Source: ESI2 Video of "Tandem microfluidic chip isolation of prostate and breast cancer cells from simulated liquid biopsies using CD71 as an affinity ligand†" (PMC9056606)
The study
The authors spike cultured human cancer cells into lysed commercial blood and pump it through PDMS-on-glass chips coated with antibody against CD71 (transferrin receptor 1), then count target and white blood cells held on the surface.

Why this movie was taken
It is probably the 0.1% spike of MDA-MB-231 (triple-negative breast cancer) cells in the 5-channel chip; ESI1 is the 10% spike. File order and the few cells in the frames favour 0.1%, but the file has no descriptive caption, so this is unsure. The chip has five parallel 1 cm channels with herringbone structures; a narrow 100 µm channel leads from the inlet to 1000 µm capture channels. Sample was applied at 0.20 mL/h for 30 min, then washed with 3% BSA in PBS. Cancer cells carry MitoTracker Green and blood cells propidium iodide; the image is greyscale, single panel. The first and last frames show different parts of the chip. Frame timing, scale and illumination for this file are not stated.

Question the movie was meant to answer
Are cells held on the chip surface at this spike level, and if so where and how many?

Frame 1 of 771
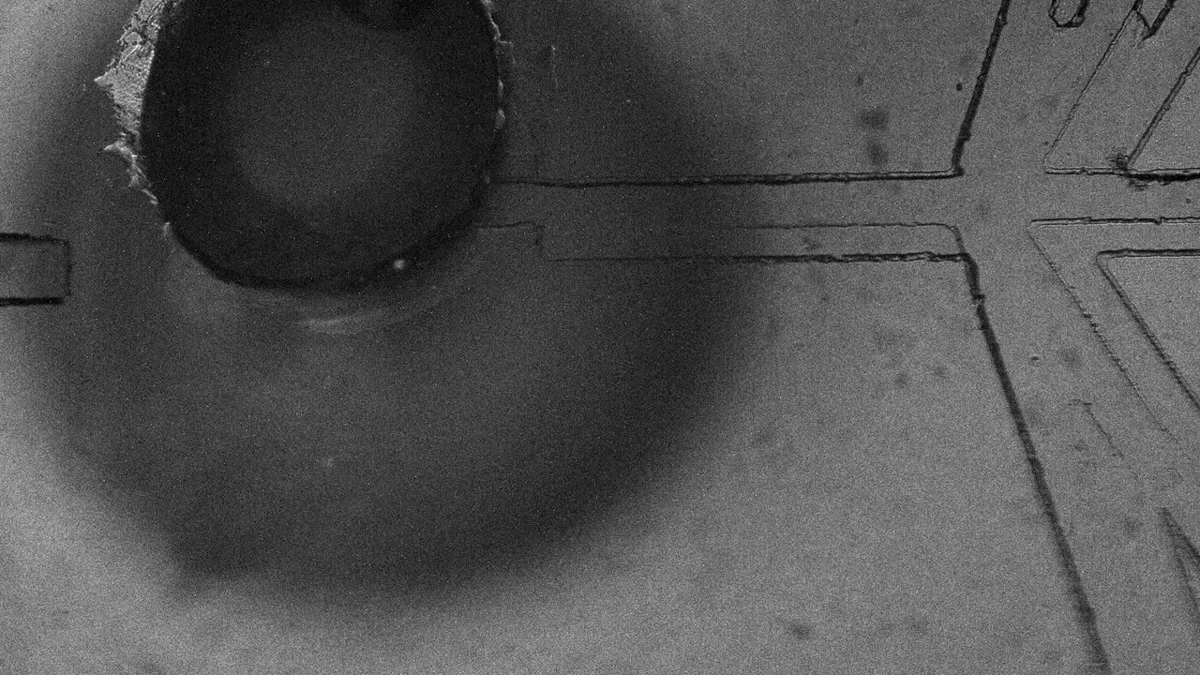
The system is a mixed suspension of cells meeting an antibody-coated surface. MDA-MB-231 cells, like most fast-dividing cells, carry CD71 (transferrin receptor 1) on their membranes to take up iron-loaded transferrin, which supports DNA synthesis and respiration. Resting white blood cells generally display much less, although activated lymphocytes can raise it. A cell is held when enough of its receptors bind the anti-CD71 antibody to resist the drag of the flow. Herringbones stir the stream so that more cells touch a wall, and the wider capture channels slow it, giving bonds longer to form. The movie asks whether, where and how many cells stay attached when tumour cells are rare, probably 0.1% here.

At this moment the entry region is nearly empty of recognisable cells. The inlet port feeds a narrow channel that opens into a flared region where the flow would divide, and no cell layer or clump lines it. One small, round, refractile body lies just inside the flare and could be a cell. The image looks like transmitted light, so neither MitoTracker nor propidium iodide can identify it, and a single frame cannot show whether it is bound or drifting. Few cells here would fit a rare spike, or capture farther downstream, but the frame does not distinguish these.

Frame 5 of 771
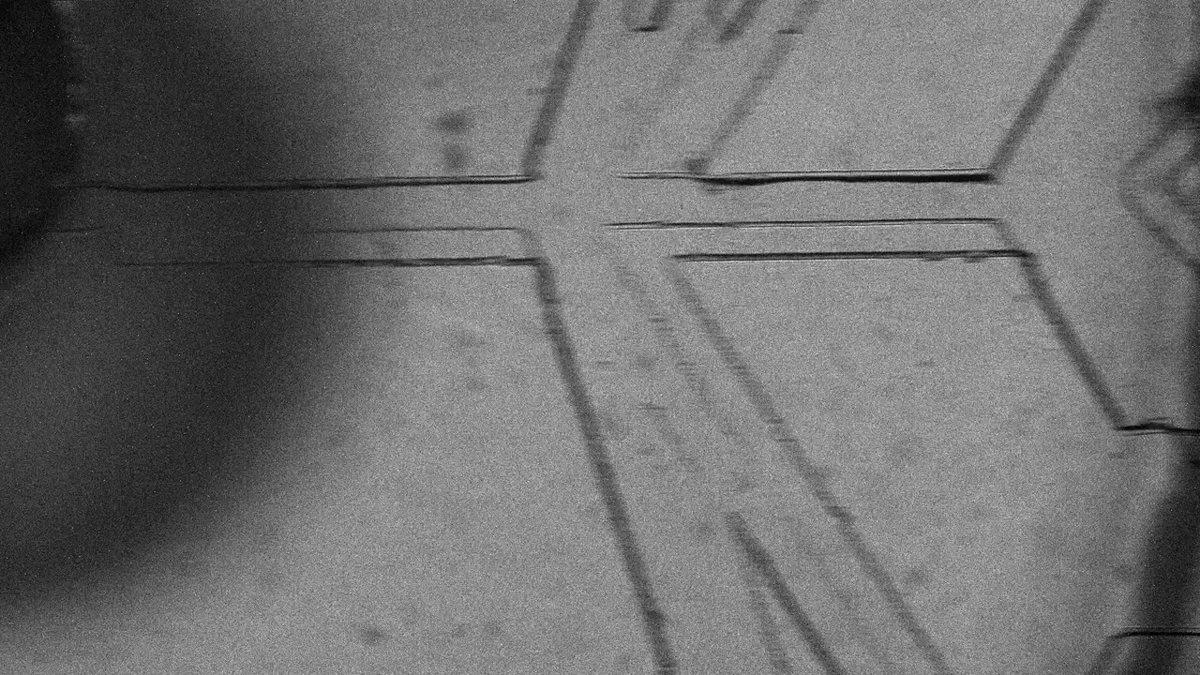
No capture or release of cells can be seen over this interval: the view slides along the chip from the inlet toward the capture region, so the changes are of place, not of cell behaviour. What earlier looked like a simple flare is a branch point. Side arms leave obliquely, while the middle channel continues straight and then widens toward a chevron-shaped structure, probably the first herringbone. Cells following the middle path would slow as it widens, so their CD71 would have longer to bind antibody and less drag to resist.

No clump or layer of cells lines the narrow passage, where faster flow probably makes holding harder. Motion blur could hide single cells, however, and the small round body noted earlier is now at most a faint smear near its expected place, so whether it is bound remains open. The blurred dark spots outside the channel walls should not be counted as captured cells.

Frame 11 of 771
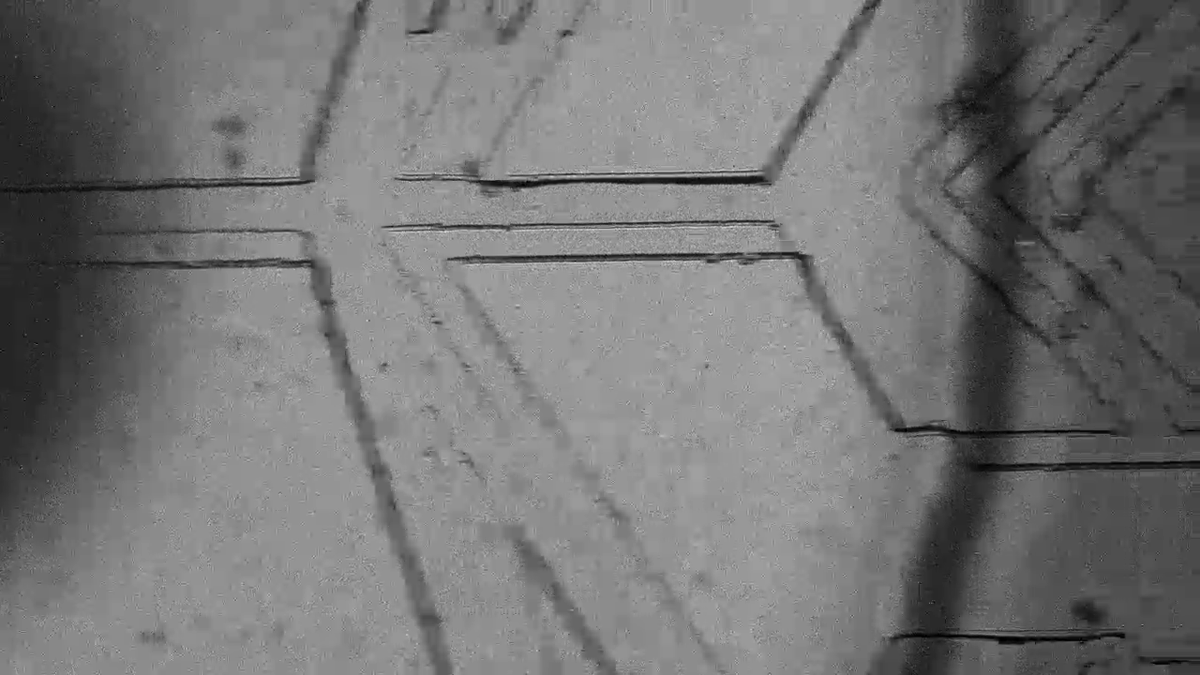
The first candidate for a held cell appears where the middle channel enters its herringbone region. A compact bright body sits between the chevrons, smearing only along the direction in which the view slides and keeping its place relative to the ridges. It is therefore stationary on the chip over these frames, not carried along by the stream. It spans roughly a tenth of the narrow passage, about 10 µm if that passage is the 100 µm channel, which is plausible for a cell.

CD71 binding to antibody is one explanation. A cell lodged against a ridge, non-specific sticking, stopped flow or a bright particle would look the same. Its brightness could be stain fluorescence or refraction, and greyscale cannot separate MitoTracker from propidium iodide.

The nested chevrons confirm the herringbone suggested earlier, which should push more cells toward a wall. The dark irregular patches among them are probably debris or casting defects, though aggregated cells cannot be excluded.

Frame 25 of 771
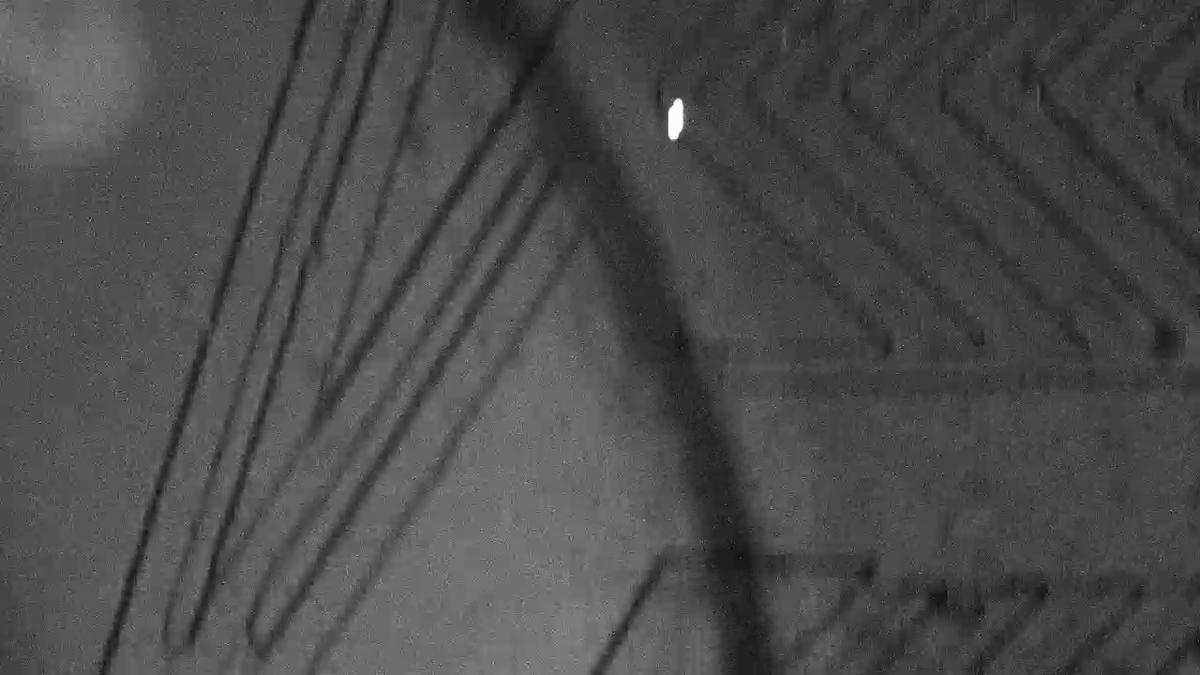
A second candidate for a held cell now lies at the tip of the first herringbone ridge in the neighbouring capture channel. The view had moved across to this channel, so the body came into sight rather than being seen to arrive or attach. Its elongation follows the direction of viewing and is probably smear, not cell shape. Its width, roughly a fifth of the narrow passage or 20 µm if that is 100 µm, could fit an MDA-MB-231 cell, although saturation enlarges it. It stays intensely bright while the transmitted light has dimmed, which favours stain fluorescence over refraction without separating MitoTracker from propidium iodide.

The earlier candidate kept its place among the middle channel's ridges, supporting retention, but when sharp it was nearer 6 µm, so a small blood cell, fragment or particle is more likely than I suggested. Two isolated bodies near herringbone entrances fit early capture of rare cells, but do not yet show CD71 specificity.

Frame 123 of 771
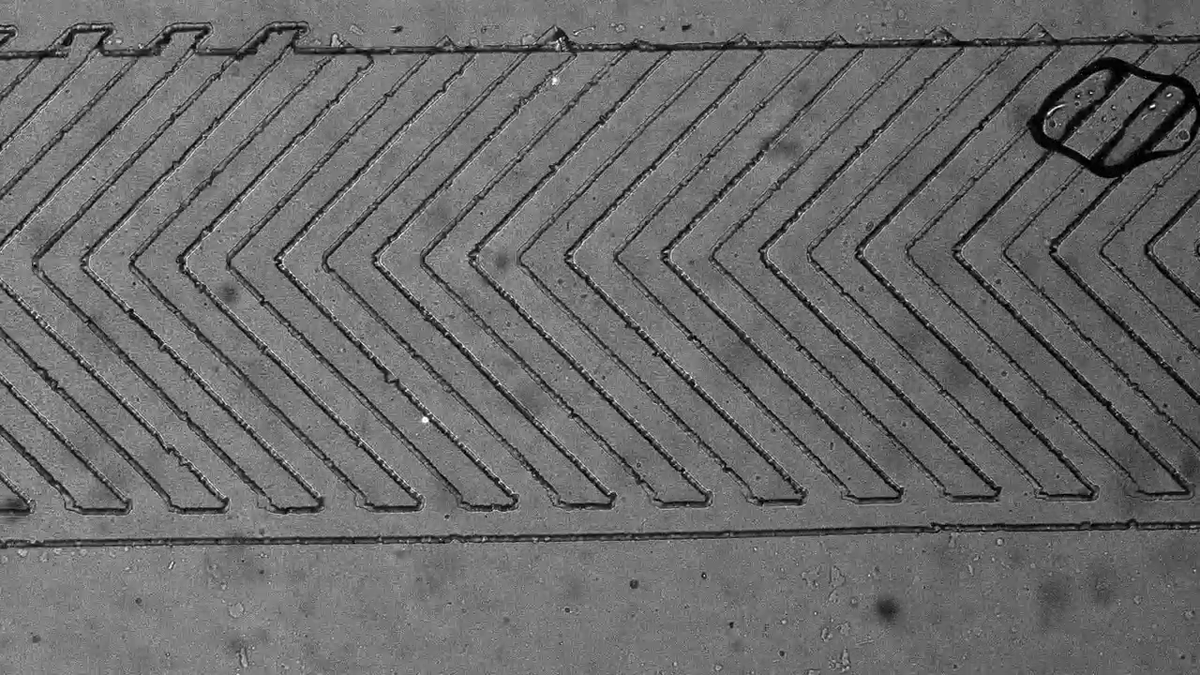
Few cells seem to be held along this stretch, as a rare spike would predict, and no bright body is seen arriving or leaving. The view moves to what is probably an outermost channel. While it rests at the entrance, no bright body sits there or drifts through, but faint, unstained specks a few micrometres wide drift downstream between the ridges. Fluid is therefore moving through this channel. It is probably not the channel with the earlier bright body, so that body's absence does not show release.

Farther along, two compact round bodies lie among the ridges, one near a side wall. They measure roughly 10–15 µm against the stated channel widths, plausible for a small MDA-MB-231 cell but equally for a stained white cell or particle. The one on a ridge arm keeps its place beside that ridge from one resting view to the next, which supports retention; neither was seen attaching.

The large dark-rimmed body spanning several ridges is probably a trapped air bubble. It would keep cells from the antibody beneath it and divert flow; in other microchannels, moving air–liquid interfaces strip attached cells, but no such stripping is seen here.

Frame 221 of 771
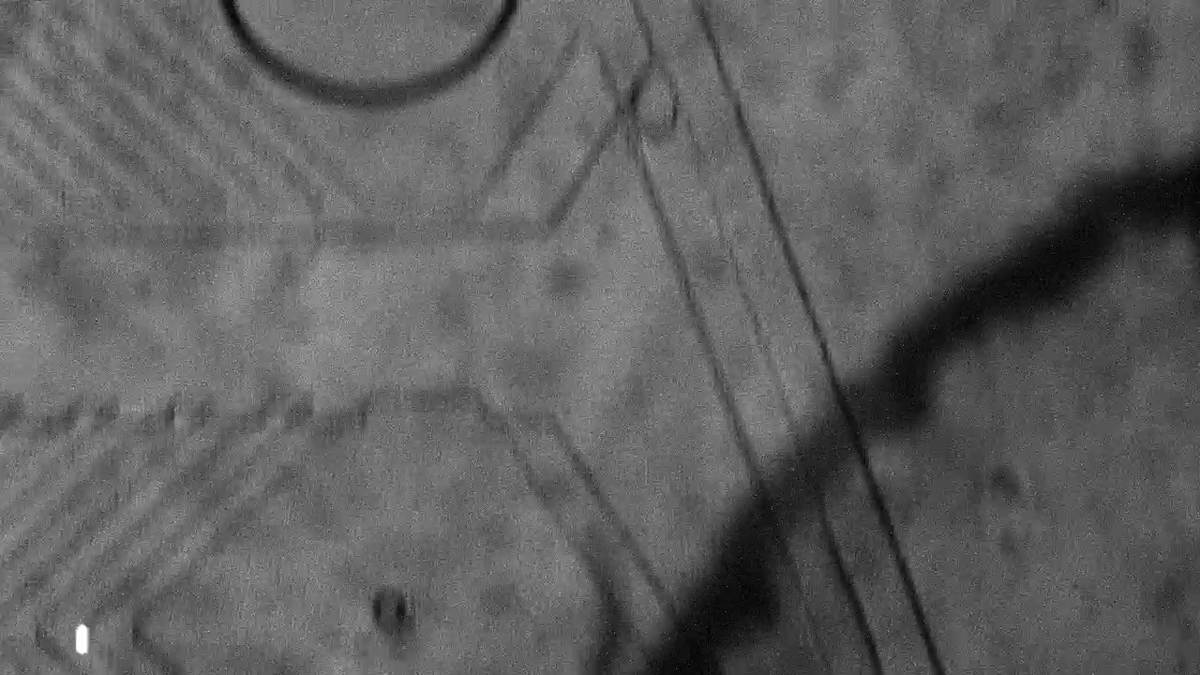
Capture still looks sparse at the far end of the outer channel: where the ridges are sharp, no new bright body is held, although fast movement of the view blurs part of the stretch. While the view rests there, faint unstained specks drift toward the outlet, so fluid is still passing. A bright body then appears in the neighbouring channel, by one of its last chevron tips. It has only just come into a moving view, so whether it is bound or drifting past cannot yet be told. Its width, about 25 µm against the 1000 µm channel and enlarged by saturation, could fit an MDA-MB-231 cell, but its stain is unproven. A cell this far along would have escaped the upstream antibody, perhaps by not touching a wall or by carrying little CD71.

Much larger trapped bubbles support the earlier air reading. One covers many ridges, and a teardrop-shaped one fills most of the outlet width without visibly advancing. They probably hide antibody and squeeze the flow into faster gaps with less contact time. That could help explain the scarcity, as could the rare spike.

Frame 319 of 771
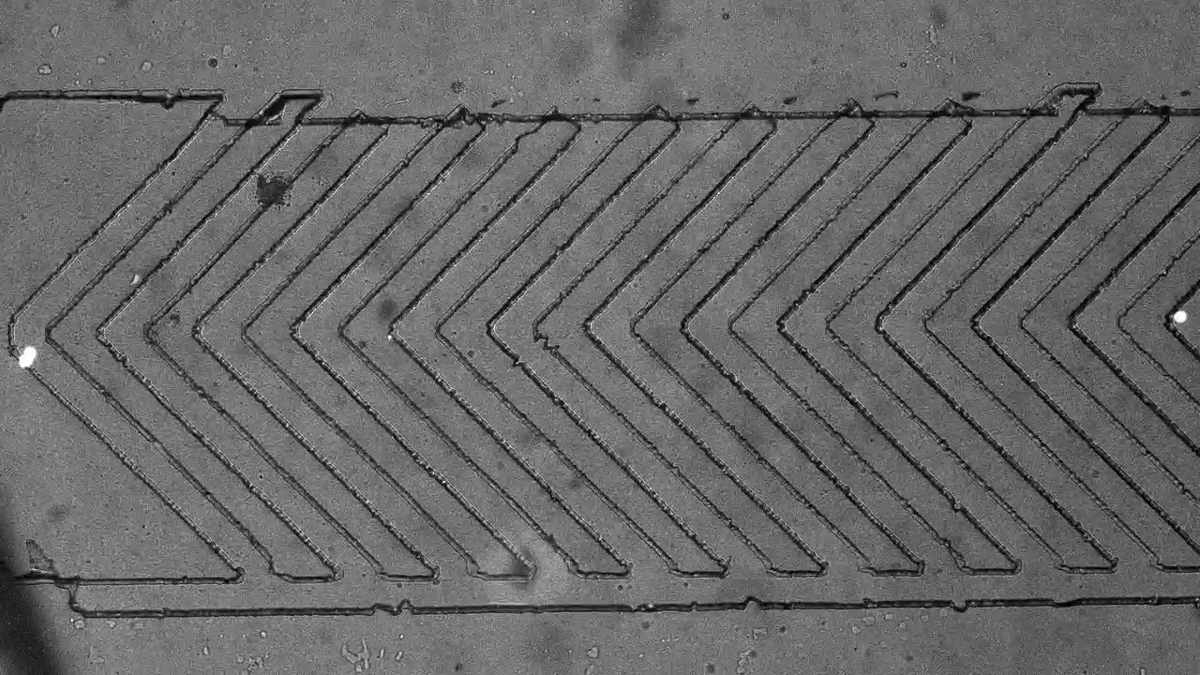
Some cells are being held while another drifts out. The bright body noted near the last chevron was never bound: while the outlet end is in view it moves steadily away from that ridge and into the outlet chamber, by about 25 µm per frame, as the ridges and a small ring in the chamber stay fixed relative to each other. Fluid is therefore flowing, and this body is leaving with it.

As the view travels back up this neighbouring channel, about eighteen other bright bodies, several touching, keep their places on the ridges through several resting views. Most lie at or near the chevron tips, with the densest group mid-channel and few elsewhere across the width. Herringbone circulation, or simply entering in the central stream, could deliver cells along this line. Beside one of them a granular clump, probably lysed-blood material, slides past downstream while the body stays, so the attachment resists the local flow; it still need not be CD71. One body near the outlet is elongated and equally fixed, perhaps a deformed cell or a fragment.

Toward the inlet, a touching pair sits at the first ridge tip, probably the body seen there earlier, which supports retention. Each is roughly 20–25 µm, enlarged by saturation, plausible for MDA-MB-231 cells. Capture is therefore uneven rather than sparse throughout.

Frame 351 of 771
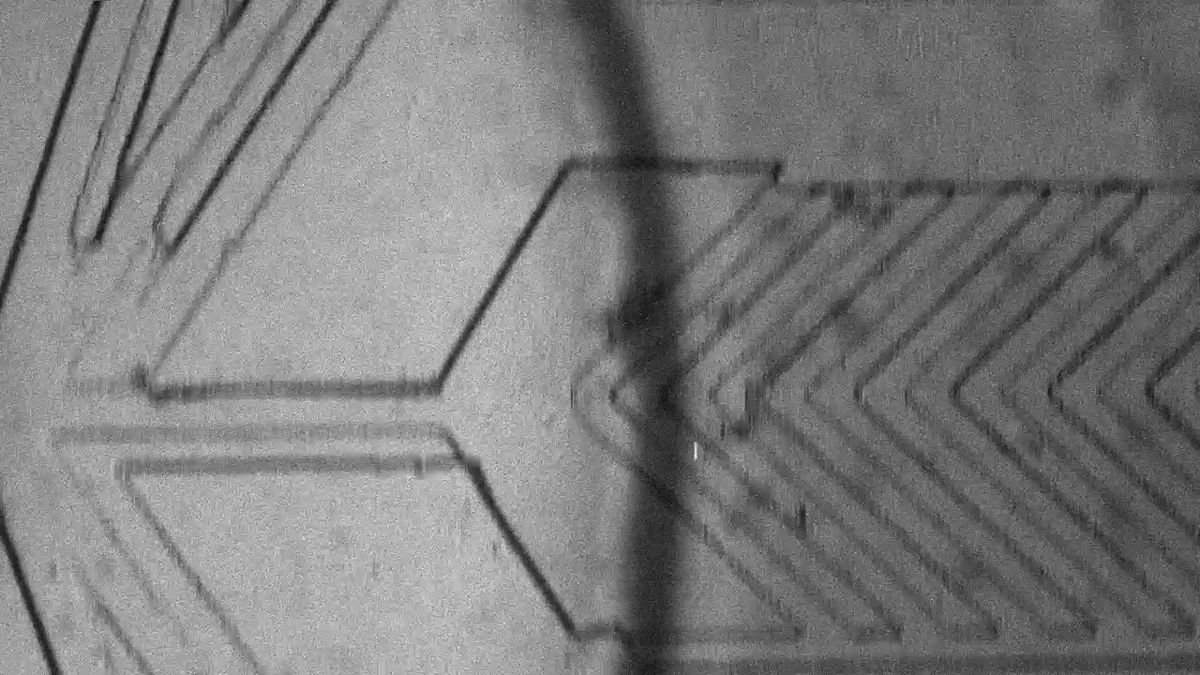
The touching pair at the first ridge tip is being held: both bodies keep the same place and orientation against the ridge while the view rests, shifts and rests again. Their position also stays fixed relative to a much smaller bright speck among the nearby ridges. They could be two MDA-MB-231 cells stuck together, or one caught against the other. Since another body was seen leaving this same channel with the fluid, the pair is probably resisting flow. Lodging at the ridge would look the same as CD71 binding.

A smaller bright body, about 20 µm, stays put in one of the narrow feed arms. This qualifies my earlier suggestion that faster flow there makes holding harder: something can stick even there. No bright body is seen drifting in this interval.

Back in the middle channel, one small bright body lies among the first ridges, only a few micrometres wide and probably the candidate noted there earlier. Its apparent persistence supports retention, but its size still fits a small blood cell, fragment or particle better than a tumour cell. No arrival or detachment is visible, and blur and the dark band could hide other cells.

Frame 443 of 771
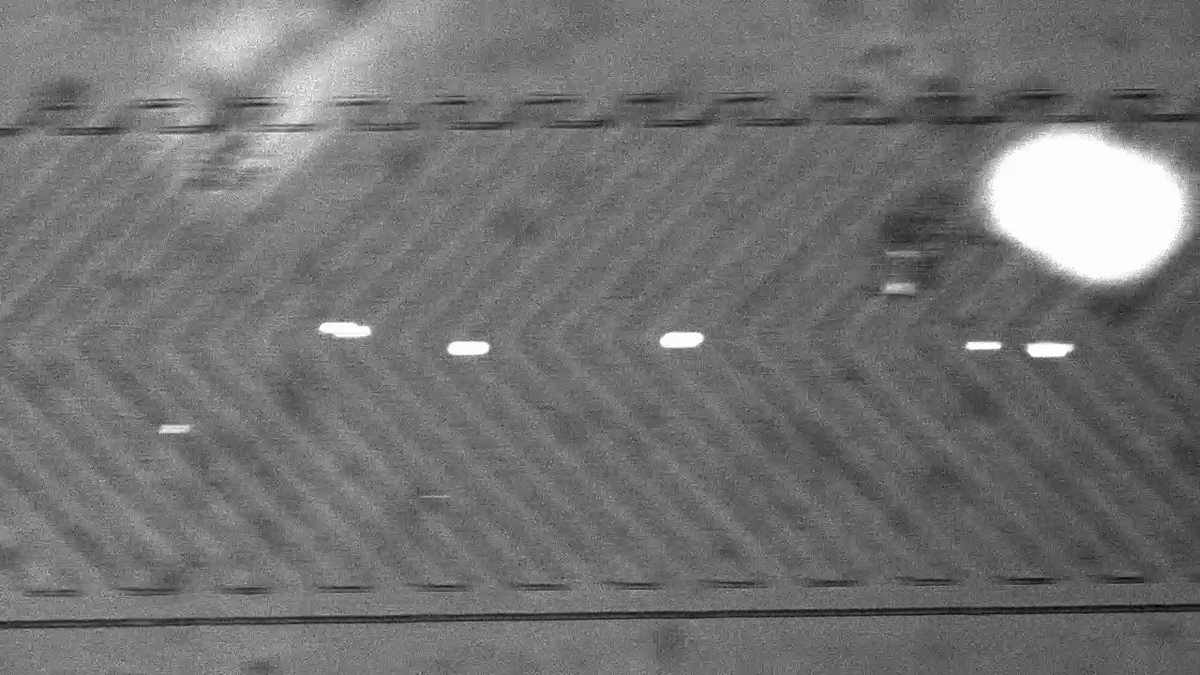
A cell-sized bright body arrives with the flow while many others stay held. It streaks along the narrow feed of the middle channel at roughly 200 µm per frame, slows to about 50 µm per frame as the channel widens, and crosses the first ridges near one side wall. It then slides obliquely inward over the ridges, by more than 100 µm toward the line of chevron tips, as herringbone circulation would carry it. It is lost when the view moves on, so attachment is not seen. At about 25 µm across it could be an MDA-MB-231 cell.

In the same sharp view the bodies farther along do not move at all. They are therefore held against flow, although lodging or non-specific sticking could do this as well as CD71 binding. Roughly twenty come into view along the channel, most at or near the chevron tips, as in the neighbouring channel, with a few out on the ridge arms. Several are in twos or threes, suggesting cells that entered as clumps or caught on one another. Many measure 25–30 µm, enlarged by saturation; smaller ones could be stained white cells.

The dark patches look granular when sharp, so aggregated blood debris now seems likelier than casting defects. Some bodies sit in or beside these patches, perhaps snagged without antibody. The glowing mass hundreds of micrometres across is too large for a cell.

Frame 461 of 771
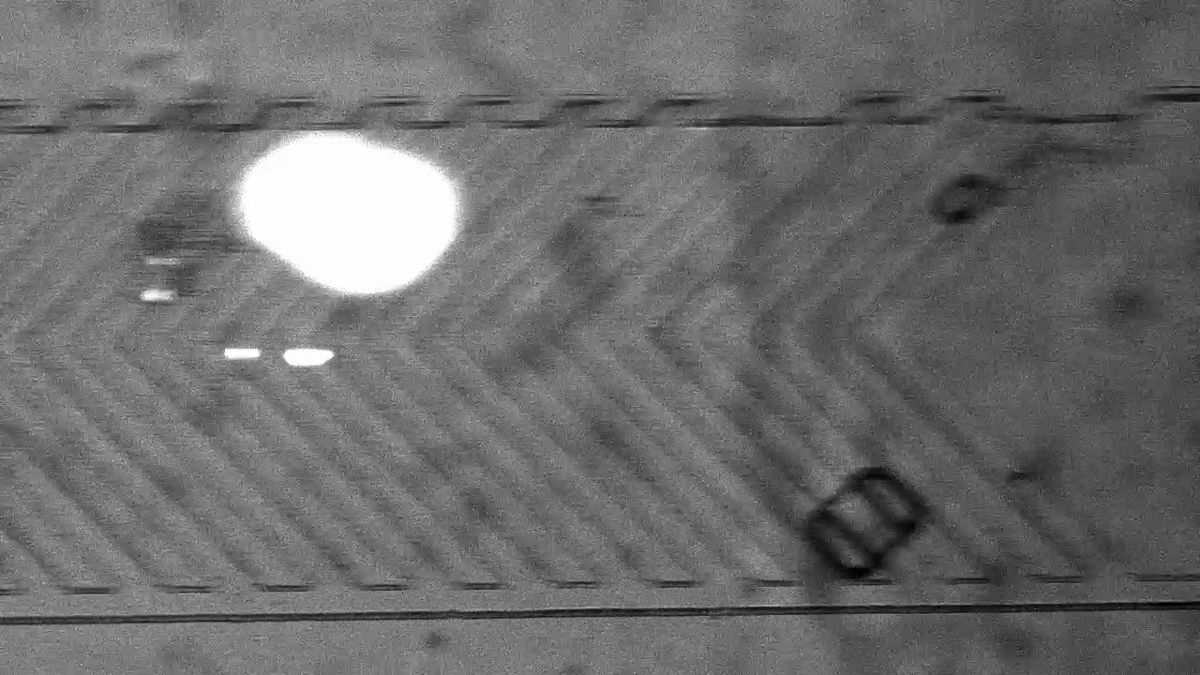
The middle channel goes on holding its cells against a flow that is still running. While the view rests, about nine bright bodies, including two touching pairs, keep their places on the ridges, and a brief jog shifts bodies and ridges together. Between the ridges, a loose granular clump tens of micrometres across moves downstream over the same frames, breaking up as it goes. The cells' attachment therefore resists drag that carries blood debris along. No bright body drifts, detaches or arrives. In focus, the larger ones are round and roughly 20–30 µm, slightly enlarged by saturation, which still suits MDA-MB-231.

Other granular debris stays at a chevron tip without any bright cell. Swirling flow therefore probably delivers material there whether or not it carries CD71, so position alone is weak evidence of antibody capture. Two bright bodies at the edge of another patch could simply be snagged.

Farther downstream, the last ridges and the start of the outlet show no bright cells, though blur could hide dim ones. Cells may mostly have been caught upstream, or the uncaught ones already washed out. The dark-rimmed, boxy body across the last ridges is probably a small bubble moulded by them.

